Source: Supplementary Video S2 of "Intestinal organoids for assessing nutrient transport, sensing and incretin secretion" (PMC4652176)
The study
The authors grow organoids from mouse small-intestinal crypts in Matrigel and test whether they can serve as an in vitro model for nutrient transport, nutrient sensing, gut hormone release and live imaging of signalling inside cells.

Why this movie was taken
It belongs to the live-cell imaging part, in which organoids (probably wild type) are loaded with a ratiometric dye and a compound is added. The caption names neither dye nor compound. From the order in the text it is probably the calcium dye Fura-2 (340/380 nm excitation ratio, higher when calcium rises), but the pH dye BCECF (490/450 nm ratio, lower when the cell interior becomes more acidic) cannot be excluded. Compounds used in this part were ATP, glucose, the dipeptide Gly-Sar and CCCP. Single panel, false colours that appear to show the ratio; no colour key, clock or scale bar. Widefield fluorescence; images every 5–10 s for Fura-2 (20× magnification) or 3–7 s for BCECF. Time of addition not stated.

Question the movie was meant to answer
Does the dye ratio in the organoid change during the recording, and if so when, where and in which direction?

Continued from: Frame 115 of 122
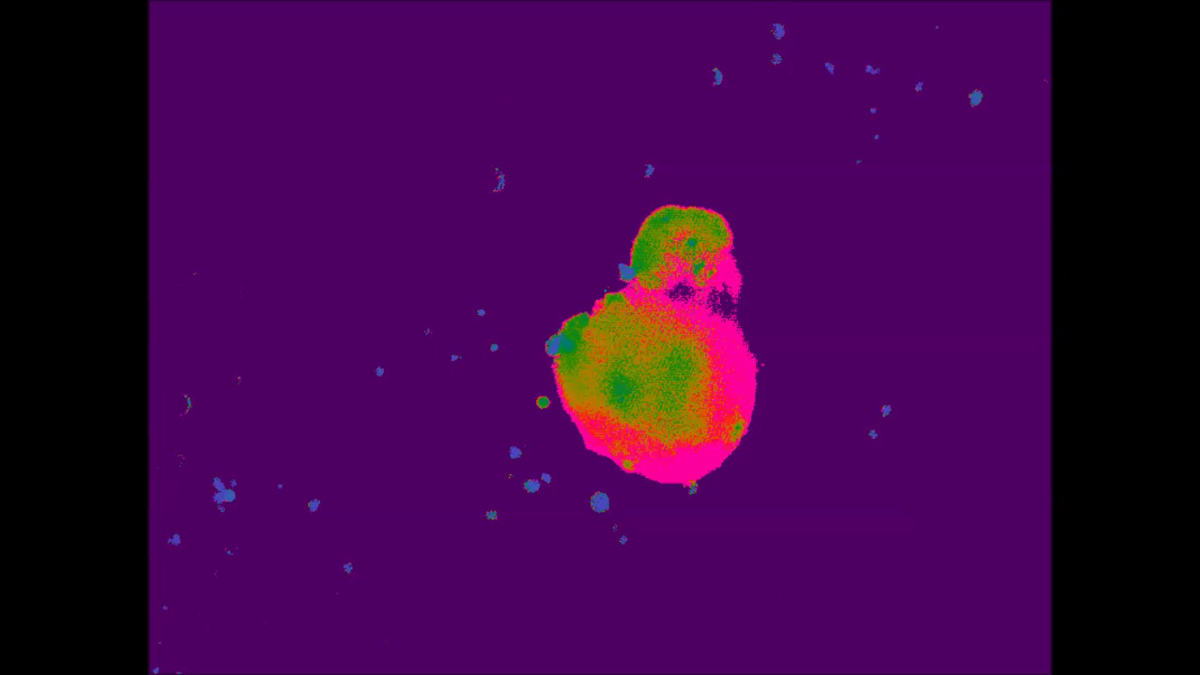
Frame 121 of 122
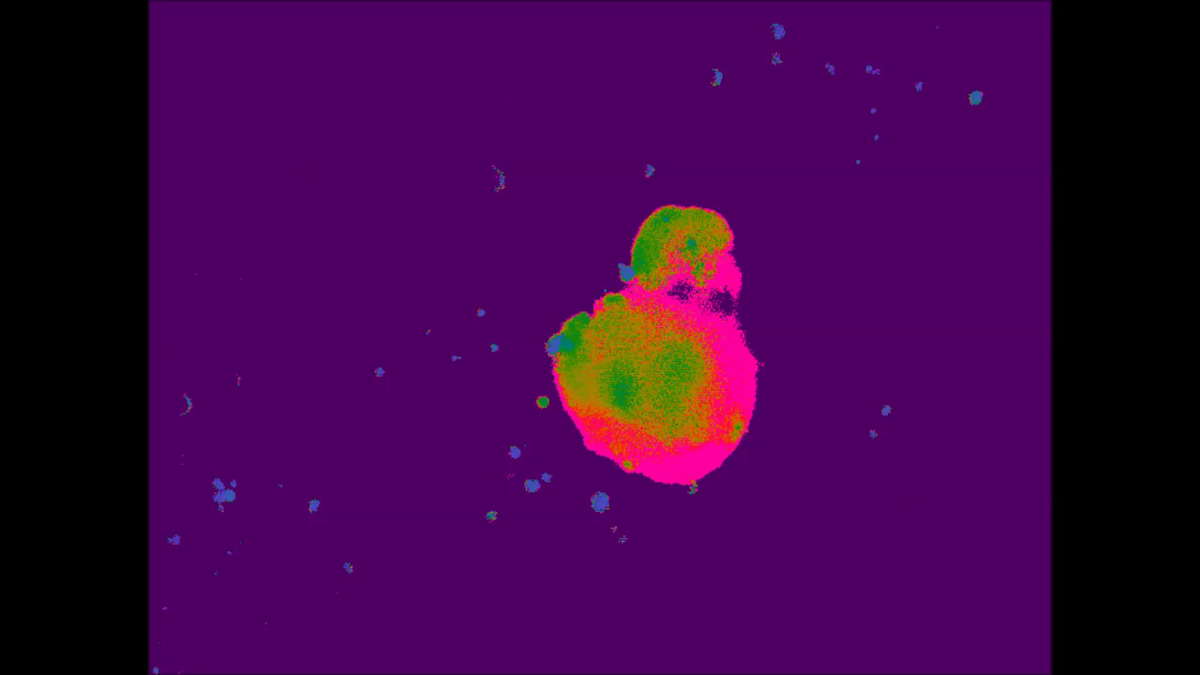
The organoid ends the recording close to a steady state: these six frames add one new image, and in it neither the body nor the lobe changes beyond the pixel flicker, and no second rise begins. The slow recovery in the lobe has probably run its course, so whatever clears the signal is roughly balanced by leak or residual stimulation, although one image cannot prove that it has stopped.

Across the movie, the epithelium therefore shows a single response: a quiet baseline, a jump within one image at frame 45 that leaves no resolvable order between cells, then a much slower decline, seen earlier in the body than in the lobe. The lobe's outer side ends close to its resting ratio, whereas its interior and most of the body stay raised. With the unlit background at the opposite end of the scale, this rise and decay best fit a Fura-2 calcium transient, with ATP a plausible trigger. CCCP with BCECF would be less expected, because it should lower the ratio and keep carrying protons while present, but neither dye nor washout is documented. Saturation hides the peak, so its size cannot be judged without a colour key.

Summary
Mouse intestinal organoid epithelium encloses a lumen, with basal membranes facing the gel, so an added compound reaches the basolateral side first. The dye ratio probably reports cytosolic calcium (Fura-2), though pH (BCECF) is not formally excluded. The movie holds 25 different images, each shown for about five frames. The cells kept a nearly steady, uneven baseline through frame 44, with only a faint creep. At frame 45, within one image, most of the lobe and outer body jumped to the display limit. The body was recovering by the next image; the lobe stayed at its ceiling until about frame 65, fell mostly by frame 85 and levelled off by about frame 115. If calcium rose, receptor-driven store release could explain the jump, and SERCA and plasma-membrane pumps the slower decline. The lobe's outer side ended near its baseline, while its interior and much of the body stayed raised. If the images are consecutive acquisitions at 5–10 s, the onset fell roughly 45–90 s in, the jump took at most 5–10 s, and the whole recording lasts about 2–4 minutes.

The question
The movie answers this largely. The ratio clearly changes once: nine nearly flat images, then a shift across most of the visible epithelium at frame 45. It reverses from frame 50 in the body and about frame 65 in the lobe, with an incomplete return in the body at frame 121. The flank and lower margin were already at the display limit, so their response cannot be judged. The direction is probably upward, because the unlit background is drawn at the opposite end of the scale, but no key confirms it. A companion movie of the same paper, drawn in the same palette, moves the opposite way: it is flat for ten images and then falls without recovering, as an acidified BCECF-loaded organoid would, although its dye is also unconfirmed here. A Fura-2 calcium transient evoked by ATP fits best; ATP gave robust Fura-2 signals in human intestinal organoids (PMC7516017). Gly-Sar could also raise calcium, as in mouse villous enterocytes (PMC6971415). Dye, compound and addition time are undocumented, and no vehicle control is shown, so causation remains unproven.

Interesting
First, the lobe stays saturated longer than the body, yet its outer side ends closer to baseline (frames 40, 55, 100, 121). Crypt-like cells might have a larger release but stronger clearance. The difference is visible; the cause is uncertain, because saturation and thickness confound it. Unsaturated confocal traces with crypt and villus markers would test it.

Second, while the rest of the body recovers, the lower side and the foot of the opposite flank creep upward from about frame 60 to frame 105. Local calcium entry could cause such a late rise. However, the foot of the flank was already rising before the response, and dim margins in the companion movie also drift upward before its change, so uneven dye loss or focus drift is likelier. Removing external calcium or blocking store-operated entry, with separate excitation channels shown, would help.

Third, the lobe's visible outline loses about a fifth of its area at frame 45 and is restored by frame 100, while its internal landmarks do not move. A dimmed excitation channel crossing the display threshold is likelier than contraction, and a fall in the 380 nm signal is what Fura-2 does when calcium rises. The outline starts to return while the lobe is still saturated, suggesting that its recovery began earlier than the ratio shows. Imaging a calcium-independent membrane marker would test this.

